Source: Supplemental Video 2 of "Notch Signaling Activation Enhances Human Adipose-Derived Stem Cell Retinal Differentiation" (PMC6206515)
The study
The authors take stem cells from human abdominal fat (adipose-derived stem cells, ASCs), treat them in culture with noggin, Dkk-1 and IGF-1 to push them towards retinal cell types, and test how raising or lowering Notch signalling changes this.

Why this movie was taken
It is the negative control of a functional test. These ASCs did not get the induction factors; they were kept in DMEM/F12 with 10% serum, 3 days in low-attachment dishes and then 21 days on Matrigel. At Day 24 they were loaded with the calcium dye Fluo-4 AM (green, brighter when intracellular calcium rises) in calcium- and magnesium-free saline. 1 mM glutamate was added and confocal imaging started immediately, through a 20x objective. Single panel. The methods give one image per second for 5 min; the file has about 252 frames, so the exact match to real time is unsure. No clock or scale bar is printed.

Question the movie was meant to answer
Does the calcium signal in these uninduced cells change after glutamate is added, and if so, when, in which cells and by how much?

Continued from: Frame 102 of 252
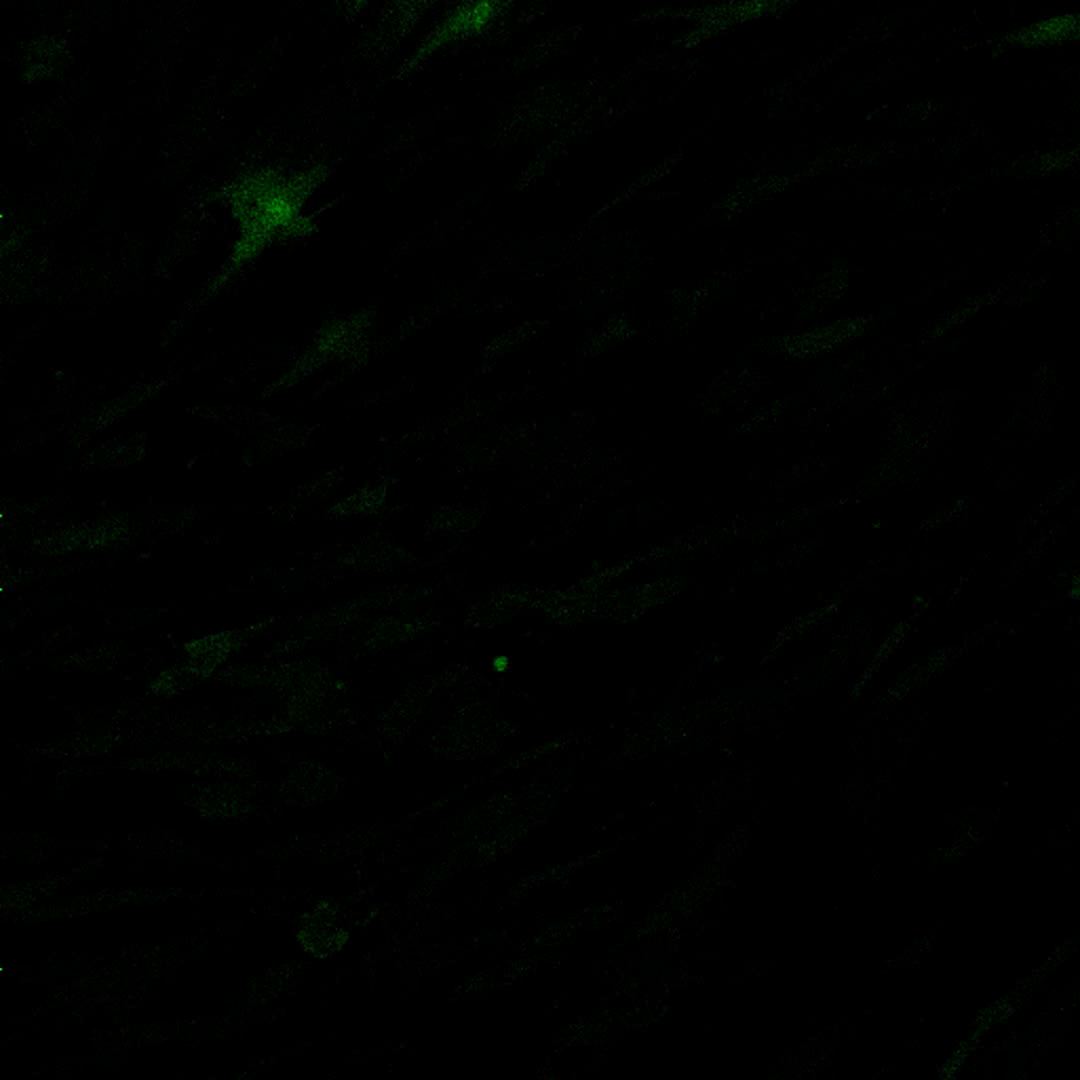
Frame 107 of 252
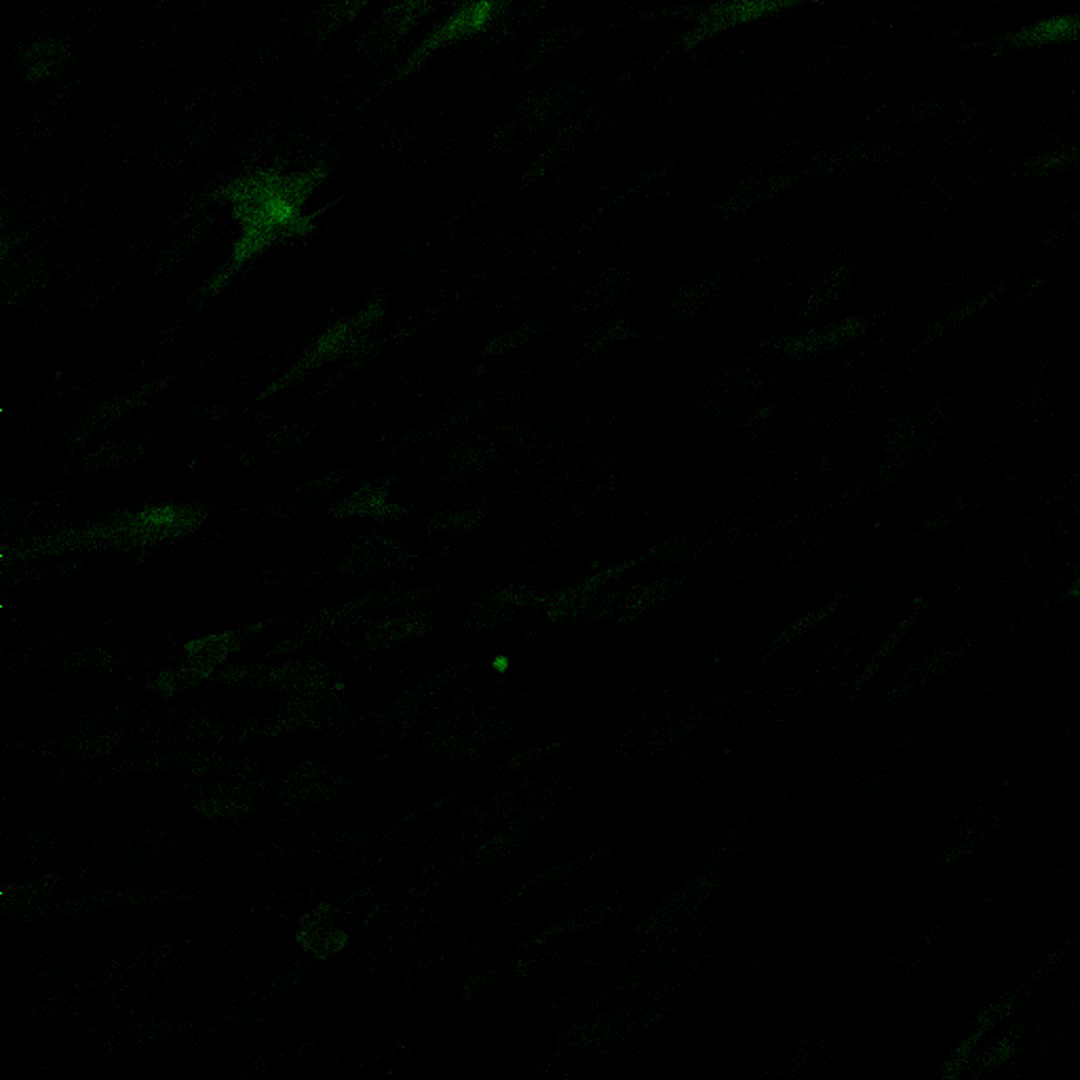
The left-edge stromal cell completes its calcium rise, and another cell joins in the lower right corner. In the left-edge cell, Fluo-4 spreads from the starting patch in both directions, reaching its blunt right end by about frame 105. A compact peak near that end then stands out at 106–107, a few seconds after the left part levelled off. This peak is probably the nucleus, filling after the cytosol, as in the polygonal cell; local thickness or continued release nearby could also contribute.

Beside the spindle cell already active near the lower right corner, a second cell brightens from 104 to 107. It is the first responder seen directly next to an active one several frames later, so passage of IP3 or ATP between neighbours becomes possible, though independent delays would look the same.

The cell below the polygonal one is now lit to both ends but stays dimmer, so response size varies, or dye loading does. The polygonal cell has stayed bright for about ten frames with little fall, which suggests that continuing IP3-driven release is still offsetting pumping. The small cell in the upper left corner, by contrast, has already lost about a quarter of its signal, so clearance starts at different times in different cells.

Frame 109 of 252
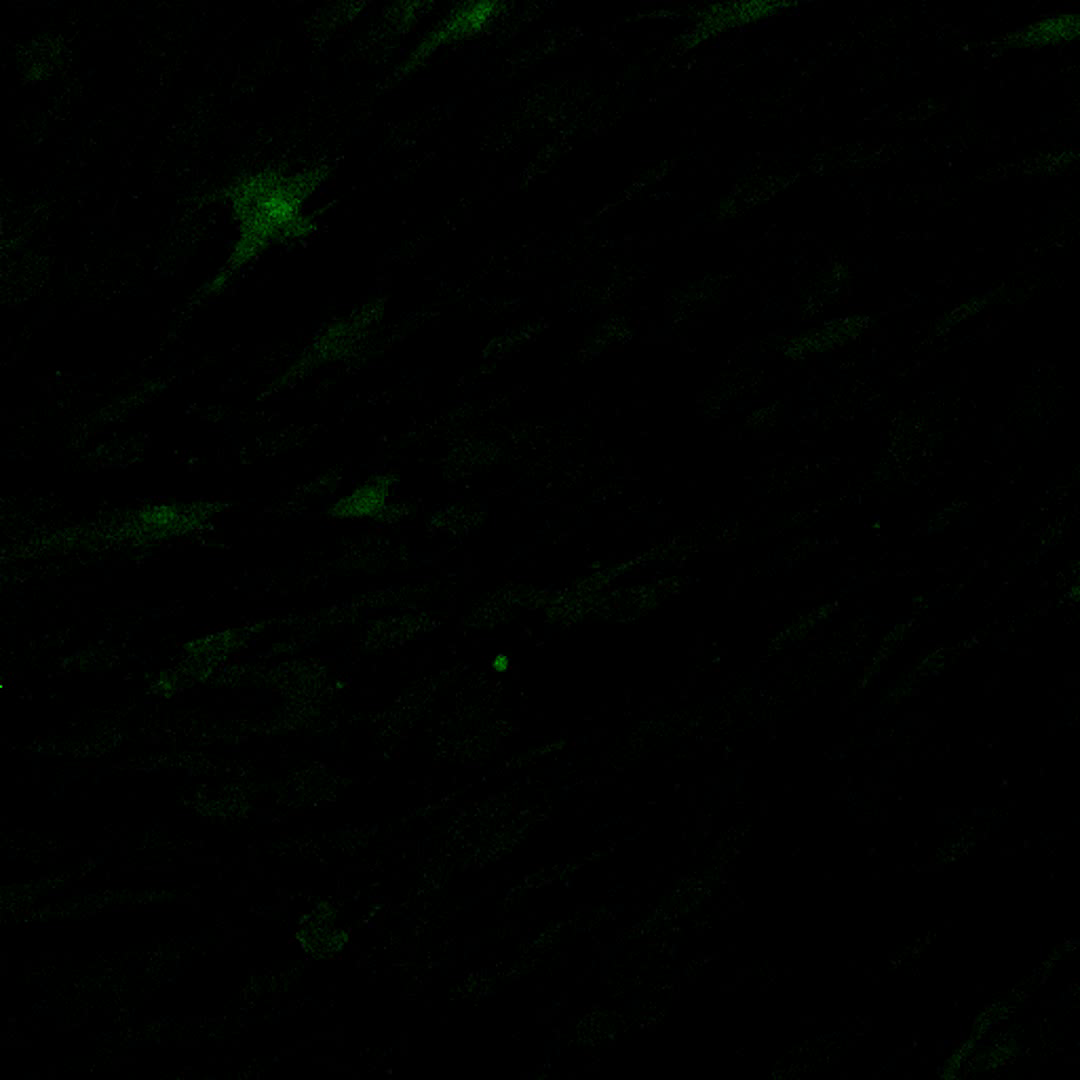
Two neighbouring stromal cells raise their calcium together, not far from the left-edge cell. A small, compact cell, visible but dim since the start, begins to brighten at about 107, doubles by 108 and is lit across its body by 109. A broader, very dim cell just above and to its right starts at almost the same moment, at the end nearer the compact cell. Such a shared start suggests a common local trigger, such as ATP released nearby or a contact between them, although coincidence is possible. The compact cell's rise over a few frames again fits store release regenerating within one cell.

The left-edge cell was not finished. Fluo-4 now shows a tapering process beyond the end I called blunt, probably as calcium reaches this thinner part late. The process points toward the compact cell, but that cell was already brightening at 107, slightly before the process became visible, and no lit structure crosses the space between them. Calcium passing through this tip is therefore not supported as the trigger, though IP3 moving ahead through an unseen contact remains possible.

The polygonal cell holds its plateau, with signal appearing slightly farther down its tapering arm. Most other cells stay near rest.

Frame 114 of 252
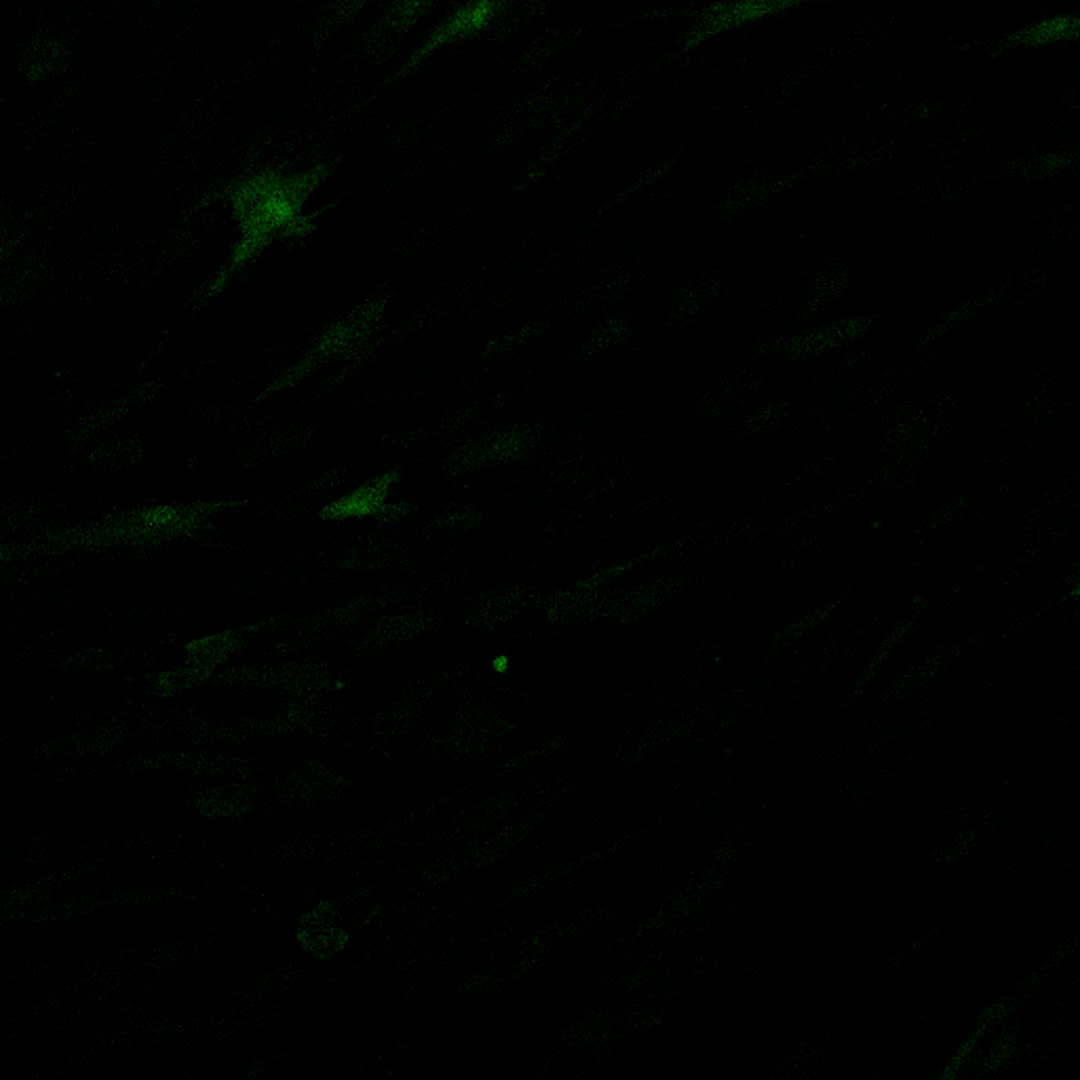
The calcium rises in the small compact cell and its broad, dim neighbour run to completion. Fluo-4 in the compact cell climbs until about frame 111, filling its pointed ends, then stays level. In the dim neighbour, which began rising with it, the signal travels from the end nearer the compact cell to the far end, which lights at about 112–113. The whole rise thus takes roughly six frames and remains only about twofold. A smaller store release, less trapped dye or a thinner cell could explain the weak response; its onward travel still fits release relayed within the cell.

The spread leads away from the compact cell, as expected if the trigger entered on that side. This is one pair only, and their nearly equal start times leave no clear order between them, so a uniform stimulus that each cell answers after its own delay, set by receptor number, IP3 production and store filling, remains possible.

The polygonal cell keeps its plateau, now nearly twenty frames long and still above nine-tenths of its peak, so release is still almost balancing clearance.

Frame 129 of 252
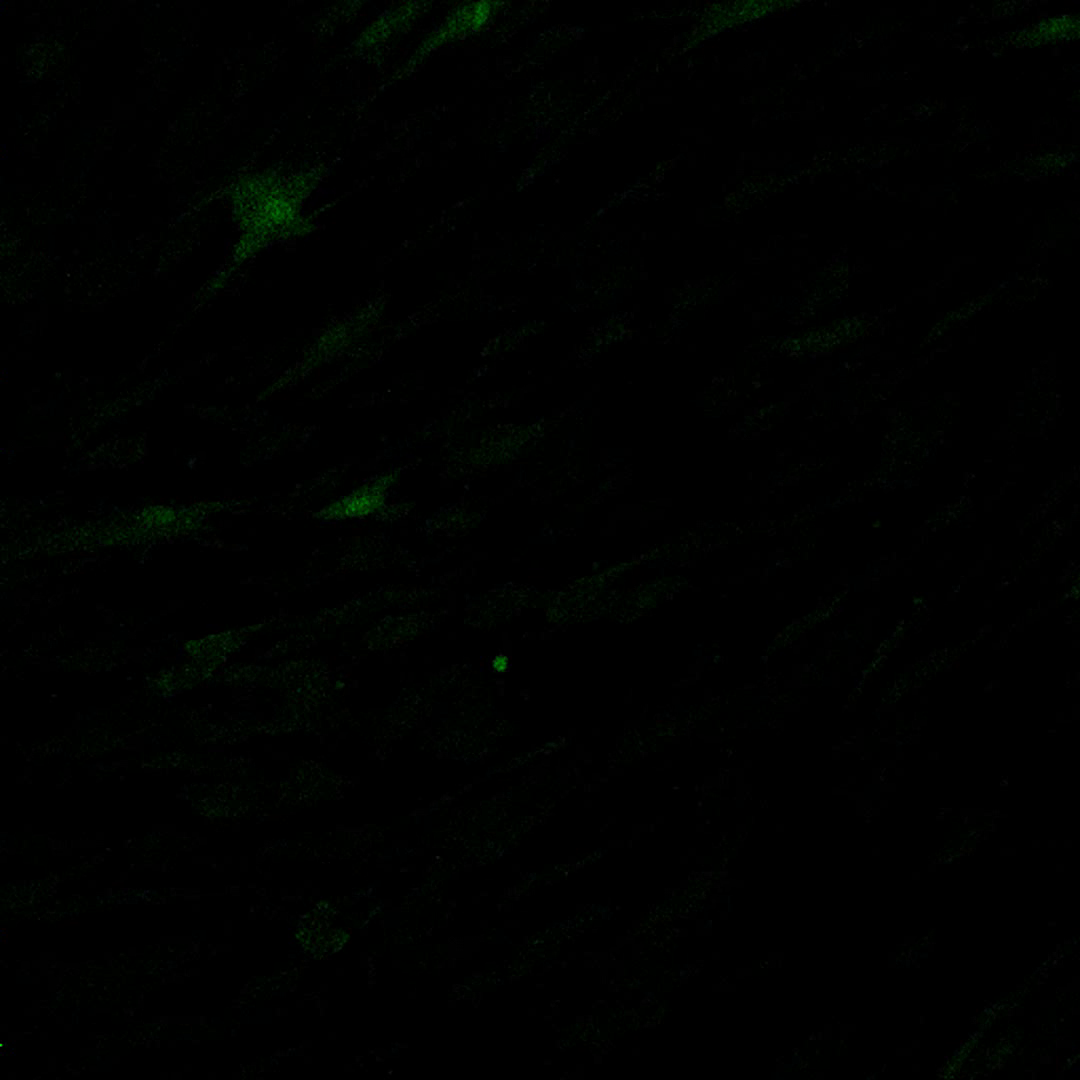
Calcium is easing down in most responding stromal cells while two more rises appear. At the upper border, left of the bright elongated cell, an end touching the border has been moderately bright since about 93; at 115–117 Fluo-4 extends through a long body there and roughly triples. This is either a second, overlapping cell or one cell in which release stayed local for twenty frames before spreading. In the lower right corner, beside the two cells already active there, a third rises weakly at 116–118. Both late rises abut active cells, which fits local recruitment, though a delay within each cell would also do.

The polygonal, left-edge, compact and below-polygonal cells have each lost roughly a fifth of their rise by 129. The upper left corner cell is already below half, and the first lower right responder has lost about a third. A slow decline fits pumps in the reticulum and plasma membrane gradually outpacing a waning release. Quiet cells and the compact bright body change little over these frames, so bleaching explains at most a small part. No cell has clearly returned to rest or fired a separate second spike, so these are prolonged single transients so far.

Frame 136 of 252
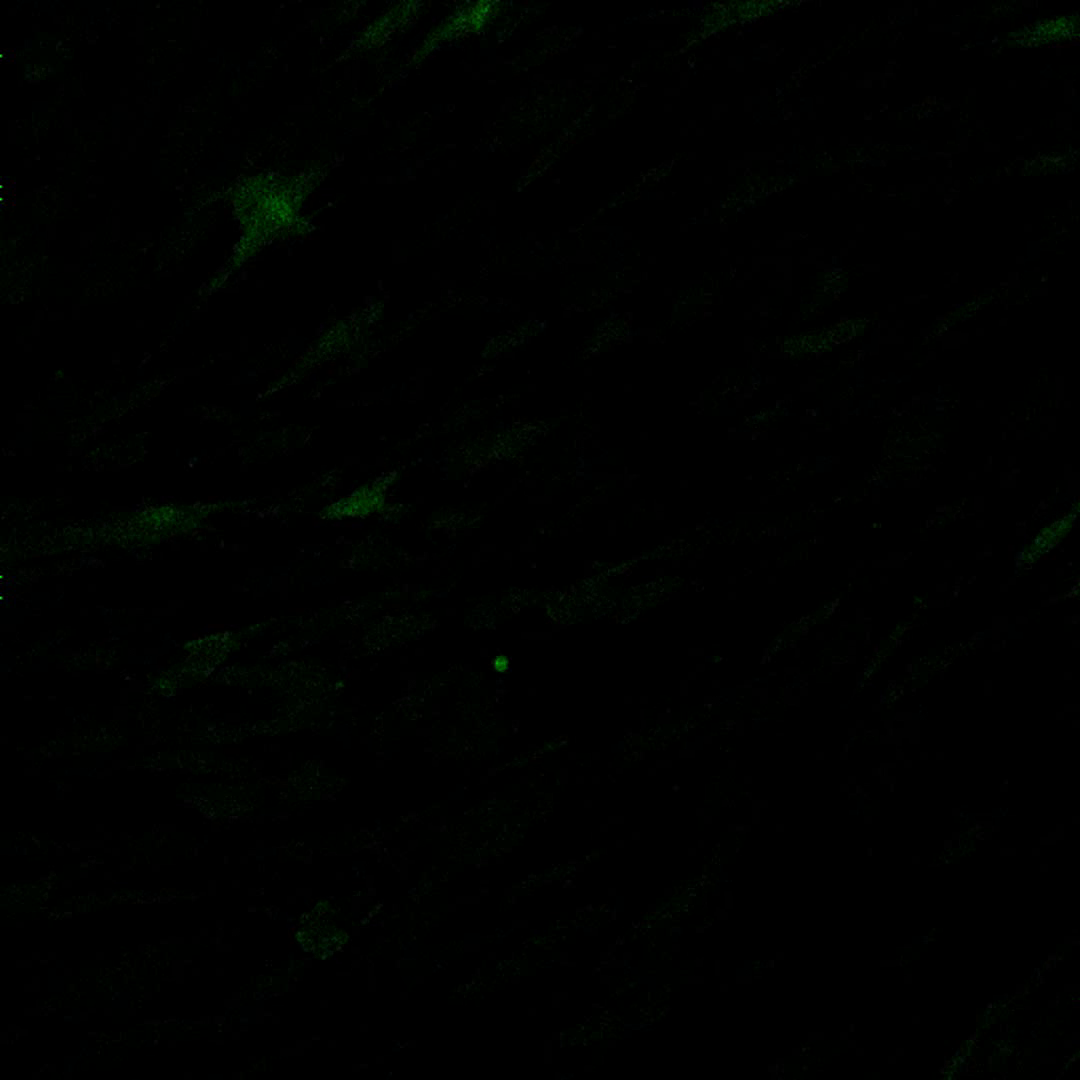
One more stromal cell raises its calcium at the right edge, about halfway down. Fluo-4 starts at the edge at about frame 132, is clear by 133, extends inward and downward along the cell by 134, and fills the visible, tapering part by 135–136. This travelling onset over a few seconds again fits regenerative store release, here entering from a part of the cell outside the field.

This cell responds some forty frames after the first one at the upper right edge, while most visible cells between them stay near rest. It is not isolated, however: a sliver of another cell just below it at the edge has been active since about 101, and one higher on the same edge since about 100. An active neighbour, in view or beyond the field, could therefore have triggered it; a long delay or spontaneous activity of its own fits equally well. Human adipose stromal cells are known to show spontaneous calcium oscillations (PMC5397732).

The earlier responders keep clearing slowly. The polygonal cell dims slightly in its upper right arm but stays brightest over the putative nucleus, and bleaching could account for only a small part of this.

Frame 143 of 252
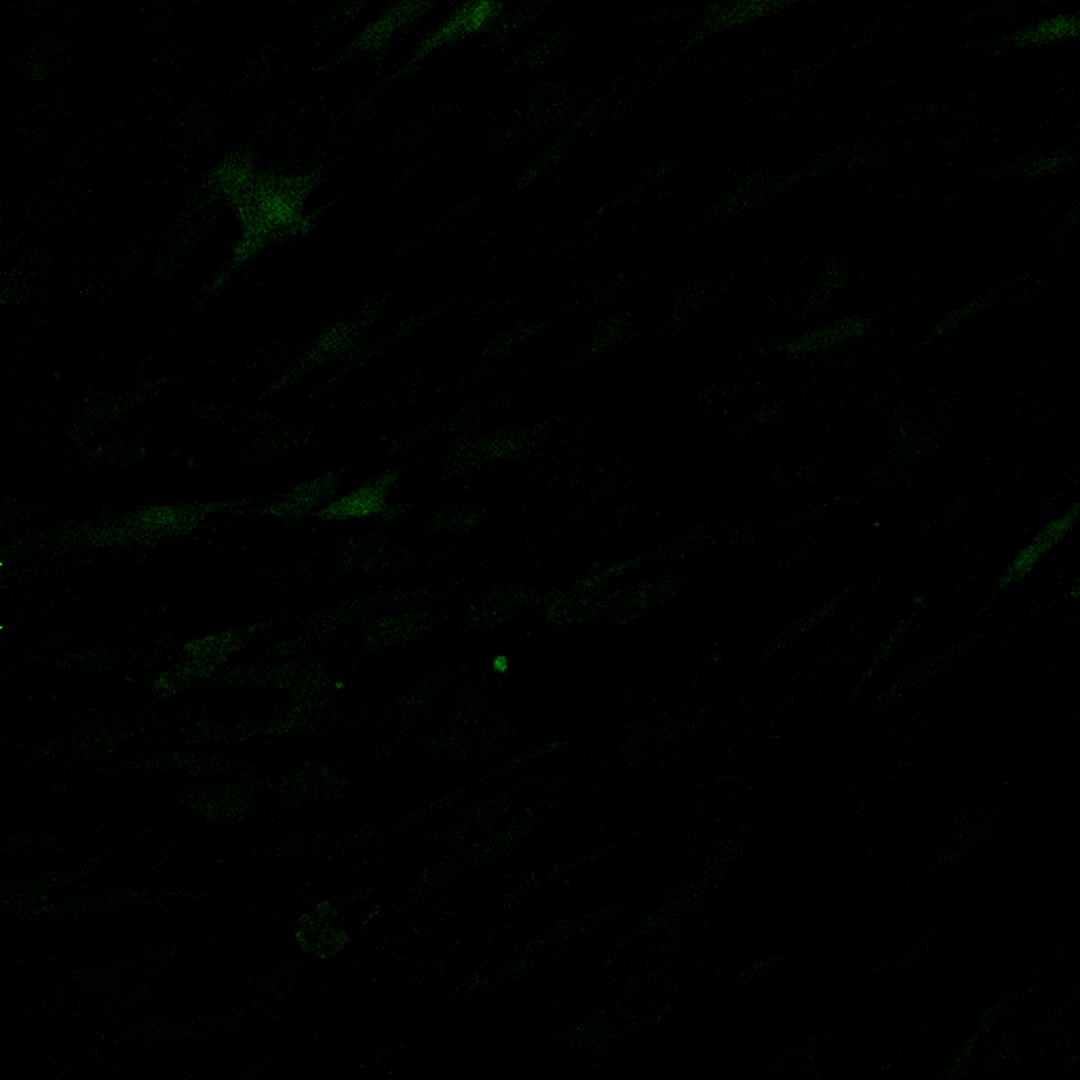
Two more stromal cells raise their calcium, each beside a long-active one. The first lies between the left-edge cell and the small compact cell. Fluo-4 creeps through a thin process in the space near the left-edge cell's tip, already by about 137; the near, lower end of the new cell lights at 138–140, and its upper body only at 142–143. The rise thus travels from the left-edge cell's side toward and along the compact cell. The process could belong to either cell, but this path makes the left-edge cell's tip a likelier source than the compact cell, through IP3 or calcium crossing a contact or ATP released there.

At the polygonal cell's upper left corner, Fluo-4 appears around 141 and spreads outward into a broad patch by 143. This could be a late-filling lobe, but the polygonal cell has been active for over forty frames, so an abutting or overlapping neighbour is likelier.

Spread away from an active cell favours local recruitment in both, although delays of roughly thirty to forty-five frames also allow independent responses to glutamate. The space I had read as empty between the left-edge and compact cells held a dim, quiet cell, so darkness was weak evidence against contact-mediated spread.

The cell below the polygonal one keeps dimming, consistent with clearance.

